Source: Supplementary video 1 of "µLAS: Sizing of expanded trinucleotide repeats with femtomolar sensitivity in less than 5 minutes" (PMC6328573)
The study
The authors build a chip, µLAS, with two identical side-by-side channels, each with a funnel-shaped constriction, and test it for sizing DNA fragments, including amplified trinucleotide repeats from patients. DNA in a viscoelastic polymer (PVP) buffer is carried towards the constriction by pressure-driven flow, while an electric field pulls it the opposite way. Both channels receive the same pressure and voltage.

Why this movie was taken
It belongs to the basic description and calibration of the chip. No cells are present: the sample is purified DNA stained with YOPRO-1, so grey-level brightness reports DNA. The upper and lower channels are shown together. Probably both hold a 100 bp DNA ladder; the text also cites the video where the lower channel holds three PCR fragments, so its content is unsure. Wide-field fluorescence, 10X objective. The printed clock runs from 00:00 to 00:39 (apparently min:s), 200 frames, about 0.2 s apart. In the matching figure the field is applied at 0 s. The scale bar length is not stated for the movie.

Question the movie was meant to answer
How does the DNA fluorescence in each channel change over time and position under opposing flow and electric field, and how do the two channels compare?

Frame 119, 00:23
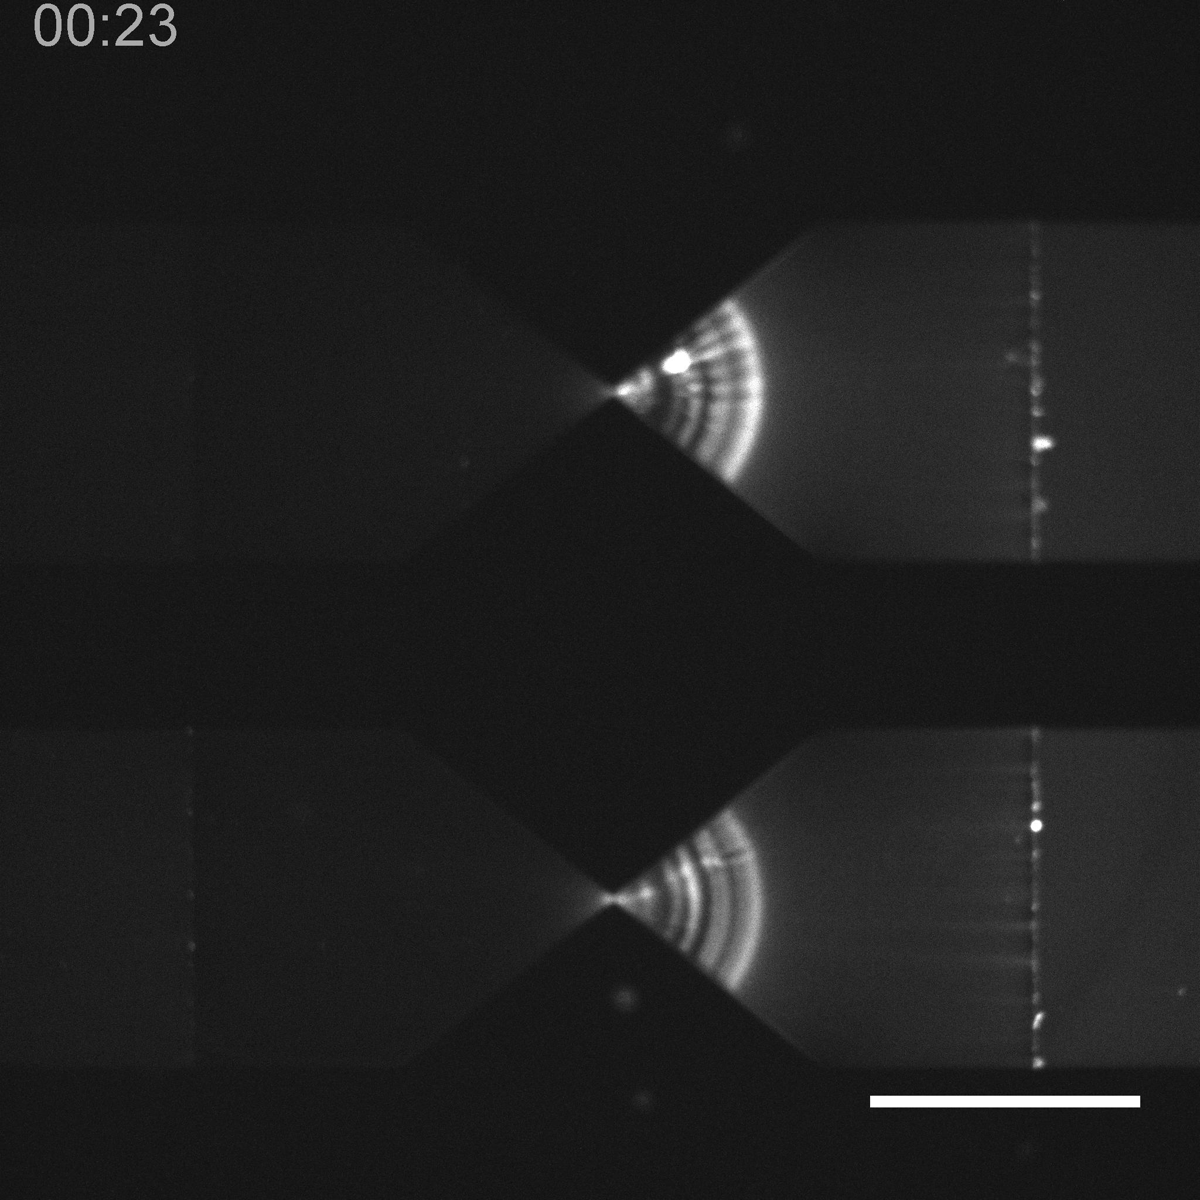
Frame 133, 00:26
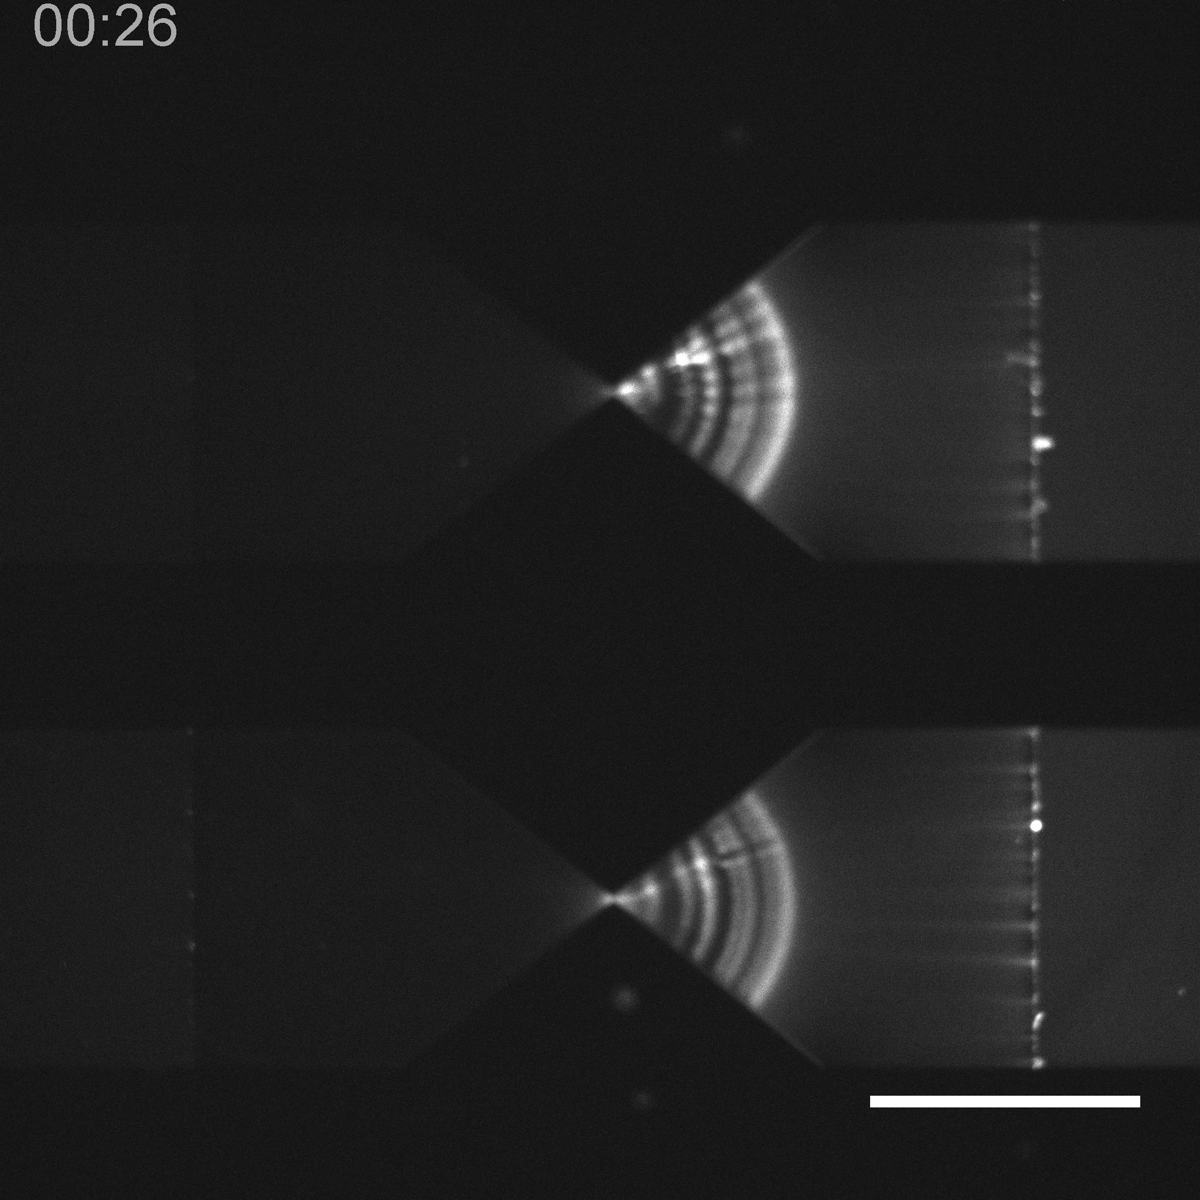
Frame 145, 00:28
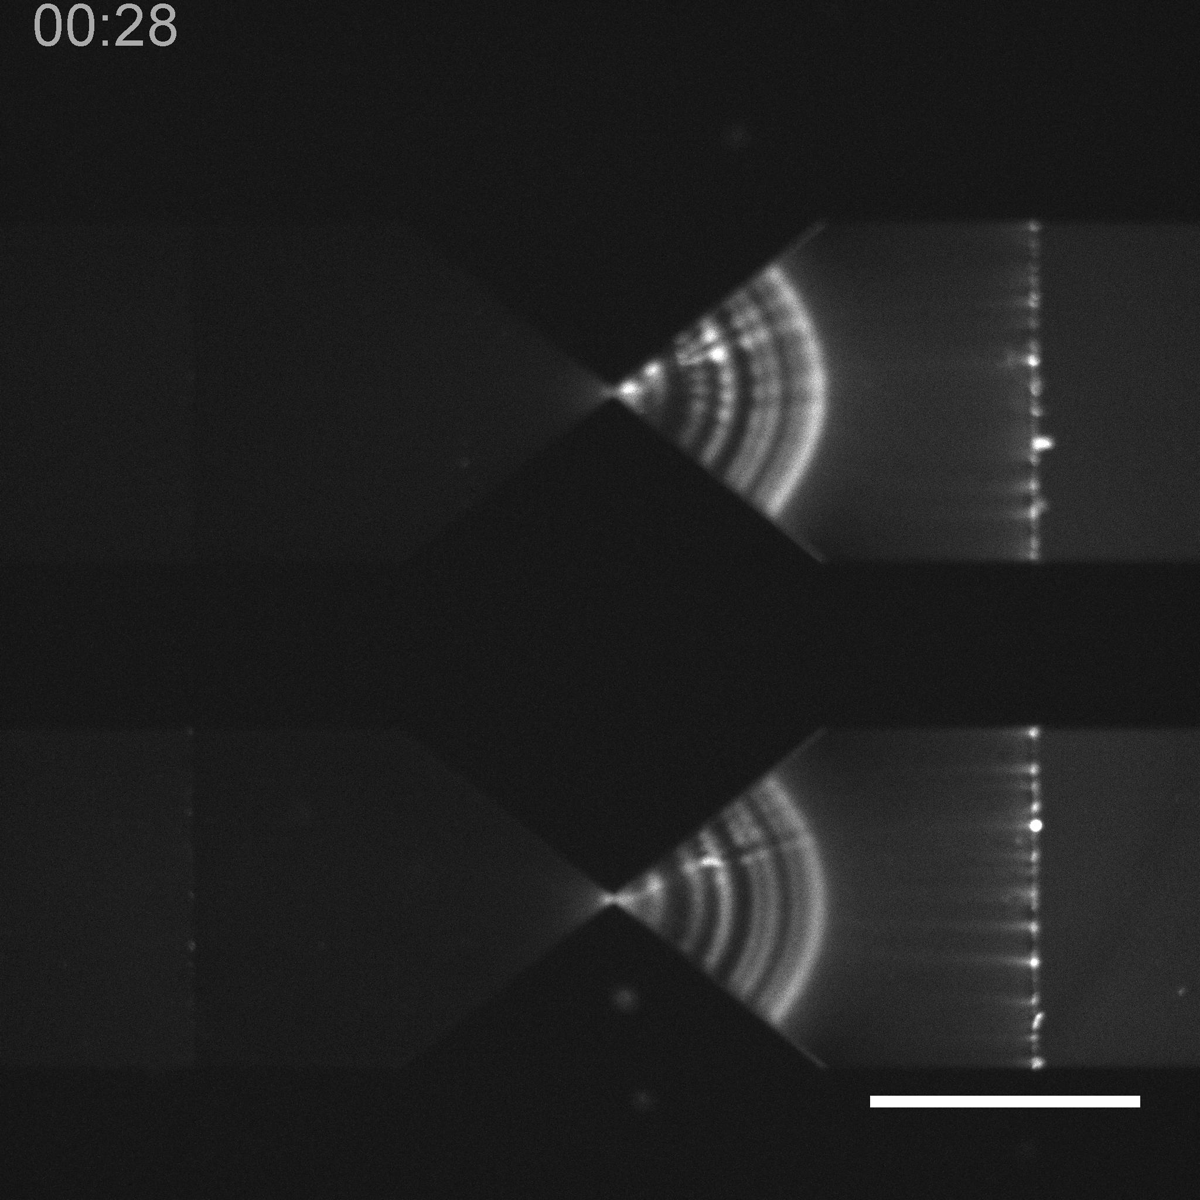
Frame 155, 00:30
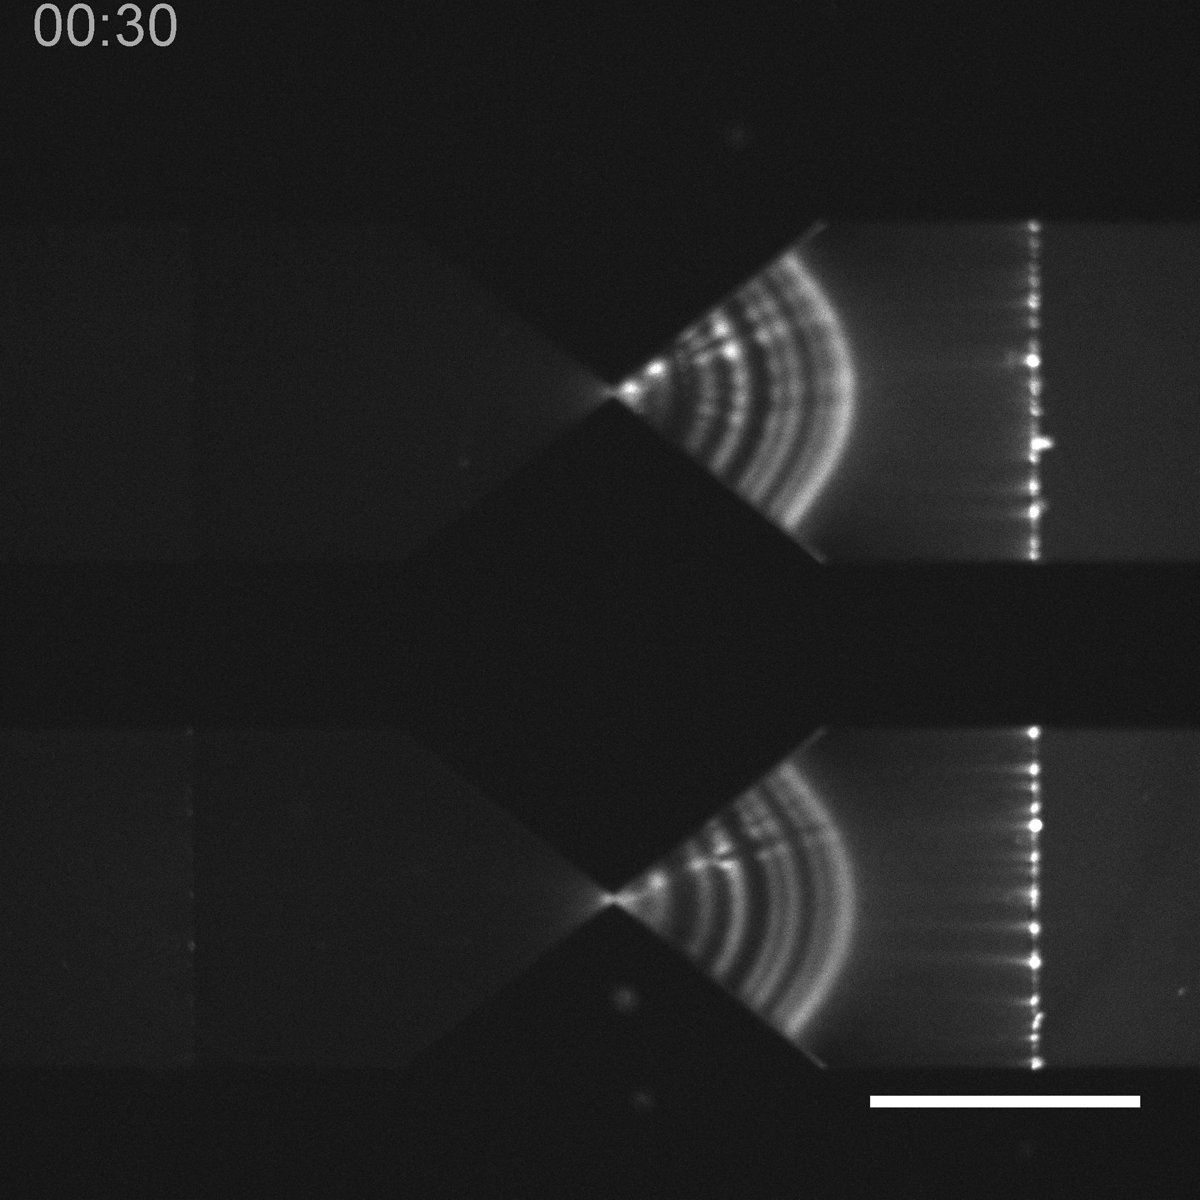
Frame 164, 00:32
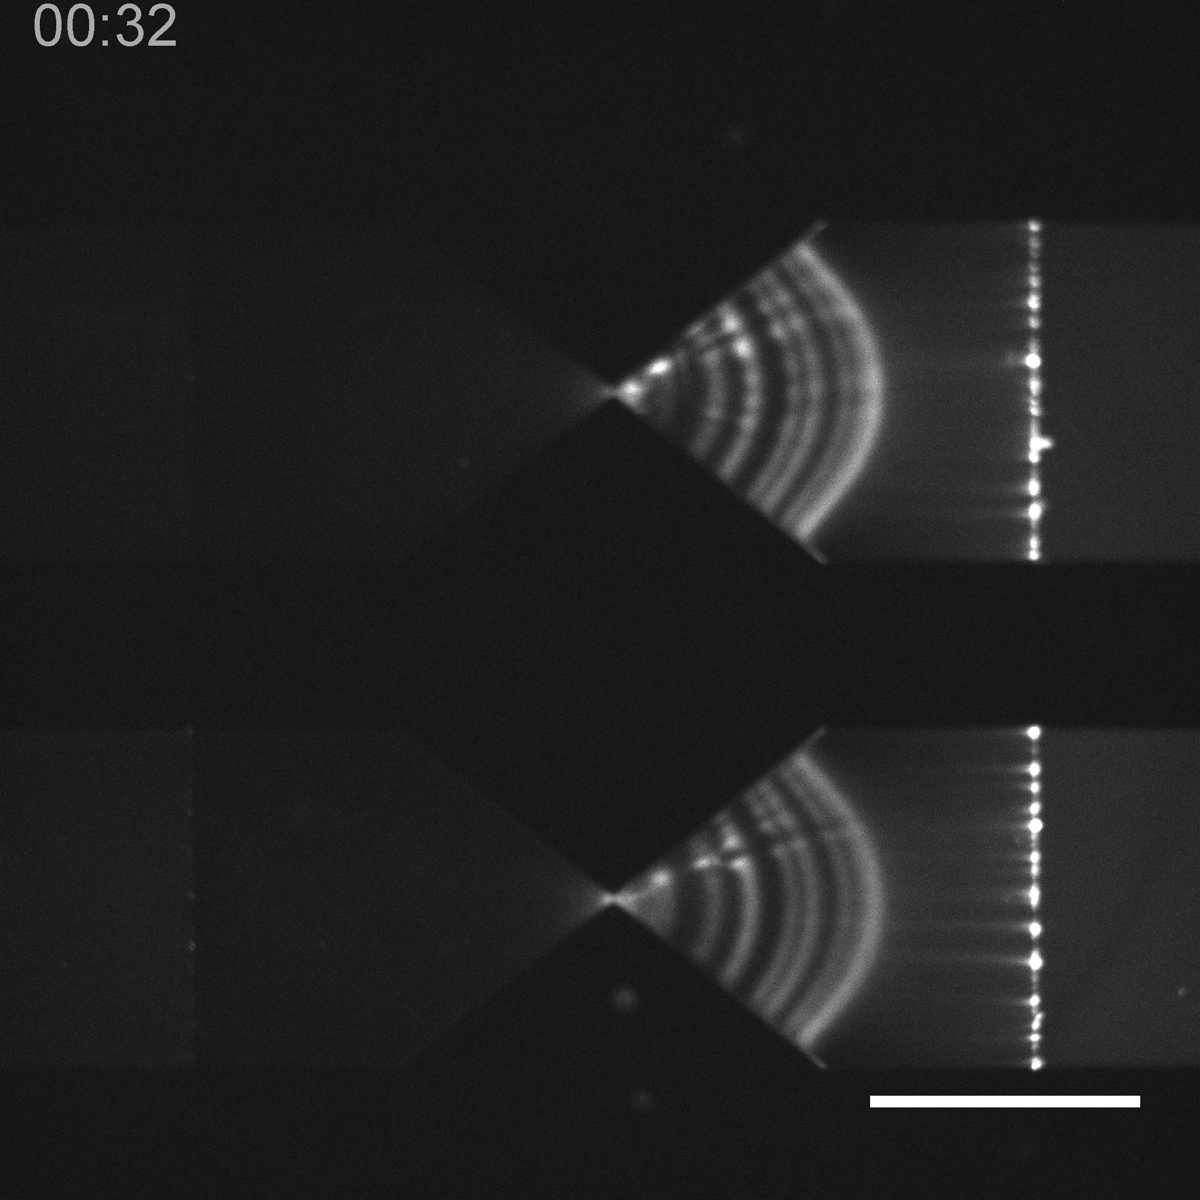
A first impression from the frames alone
A second DNA trap forms at the reservoir edge as a row of beads that grow and merge. Seen: DNA gathers at this edge from about frame 109-126, first with thin streaks toward the throat, then as separate and fairly regularly spaced beads in both channels (clear by frames 154-171), which join into an almost continuous line by frame 188. Some beads sit on particles present from the start, but many grow where little was visible. The edge gains while the funnels stop filling and before the front reaches it. Inference: the edge is probably a depth step where shear and field jump locally, so it can trap DNA before the funnel does, perhaps the longest or aggregated molecules. The regular beading may be an instability of the trapped DNA line rather than only snagging on debris. For sizing, this trap could remove part of the sample from the measurement.

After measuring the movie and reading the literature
Chip depth step traps DNA at fixed spots
In this one movie of a DNA-sizing chip, DNA also piles up in both channels upstream of the measuring funnel, at a sharp full-width edge that is probably the etched change of depth, as bright beads that brighten in place rather than moving and merging.

First, what could not be tested: no flow, field or depth imaging, no dye-only or single-length control, and no second movie. The cause of what follows is therefore inferred.

DNA in this chip is pushed towards a narrow throat by flow and pulled back by an electric field, and is meant to pile up in the funnel by length. In this movie it also piles up earlier, along a straight full-width edge, in 2 of 2 channels. Edge brightness barely changes to frame 100, then climbs from about 50-57 to 130 grey levels while the deep side stays flat and nothing drifts. The gain starts before the leading band arrives. At frame 180 the edge holds 19-20% of the light gained, an underestimate because of clipping.

The first reader guessed a depth step. The Methods give two etch depths, 16 µm and 2 µm, and the brighter side fits the deep one. A step squeezes flow and field as the funnel does, so it could hold DNA in the same way. The match of edge and step is very likely; the mechanism is borrowed from the authors' account of the funnel.

The beads are less special than described. Regular spacing passed only 3 of 10 tests against random placement with a minimum gap. Seven of ten tracked beads stayed within one pixel and three moved two or three, so 'merging' is gaps filling in. Seven of 23 beads lay near a particle present at the start, as chance would give. An earlier test that seemed to show a link used a window partly outside the channel.

Faint streaks on the throat side mark the same sites (r = 0.80 and 0.85), though at the strongest site streak and bead grow together rather than in turn. Figure 1B shows such streaks without comment, with the edge cropped off. Of 17 streaks there, 12 fall within six pixels of a bead in the movie (mean miss 4.7, chance 8.5, p < 0.001); five do not. I read them by eye, knowing the beads, and that it is another run on the same chip is judged from appearance. Recurring sites would point to edge roughness or fixed upstream supply rather than an instability.

I found no discussion of this trap in the parts of the paper I read; the raw micrographs in the supplement could not be opened. DNA gathering at a sudden change of section is known (PMC5663963). This is a new case of a known kind, useful mainly to chip designers. Whether it removes sample from the measurement or selects long DNA is untested.

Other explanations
1. Self-organised beading with its own wavelength (about 15%). For: 3 of 10 spacing tests p < 0.05, 36 px repeat in the lower channel. Against: no clear period in the upper channel, beads nearly still, site match in Fig. 1B (by eye).
2. Snagging on bright debris seen in frame 1 (under 10% as main cause). For: in a check (partial width) initial brightness correlated with gain in the upper channel (r 0.52-0.70) and bead-particle distance gave p 0.003-0.03; those windows included rows outside the channel wall (y > 561). Against: with the right width r = 0.03 and 0.05, and 7 of 23 beads near particles, as by chance. Dark debris or etch roughness is not excluded and is one form of the fixed-site reading.
3. Fixed lateral variation in supply from upstream, rather than the edge itself (about 20% as origin of the sites). Untested; no streaks noticed on the deep side by eye.
4. Only long or aggregated DNA is trapped: cannot tell, no length control. Bands do keep moving upstream to the edge.
5. Optical scatter or focus (under 3%). Against: late, local gain, no drift, flat deep side.
6. Dye build-up without DNA: no control; judged unlikely from background knowledge.

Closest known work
Nearest opened: PMC6328573 (the source). Same: DNA trapped where flow and field change (funnel), and the two etch depths. Left as new: the step as a second trap, and bead sites along it.
PMC5663963 (opened at passages). Same: DNA collects in a bolus at a capillary orifice, balanced between flow and an induced field. Differs: ion gradient, no applied field, no row of fixed beads.
Ref 8 of the source, Ranchon et al., Lab Chip 2016 (not opened; abstract seen inside the supplement): DNA stalls and accumulates in a funnel. Same mechanism, in width rather than depth; whether it shows the step is unknown.
PMC6190468 (not opened, search result): vortices at a micro/nanochannel interface with perm-selective nanochannels; different physics.
Ten searches found no report of this pattern, but the search covers titles and abstracts of open papers only.

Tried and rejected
Bead-debris association: present in the partial-width test (windows partly outside the channel), gone at full width. Regular spacing: strong against fully random placement (p up to 0.006), weak with a minimum gap (3 of 10 tests). Streaks strictly before beads: not supported at the strongest site. First mass budget and off-axis front tracking replaced by a check. Sample loss: not shown. From f150 to f180 the edge gained 418 (upper) and 355 (lower) while the inner region changed by -105 and +25, and total gain slowed, so DNA at the edge could be newly arriving or swept back; clipping hides the balance. Scale: bar is 270 px but its length is unstated, so distances stay in pixels. Checks failed with script errors and gave no data.

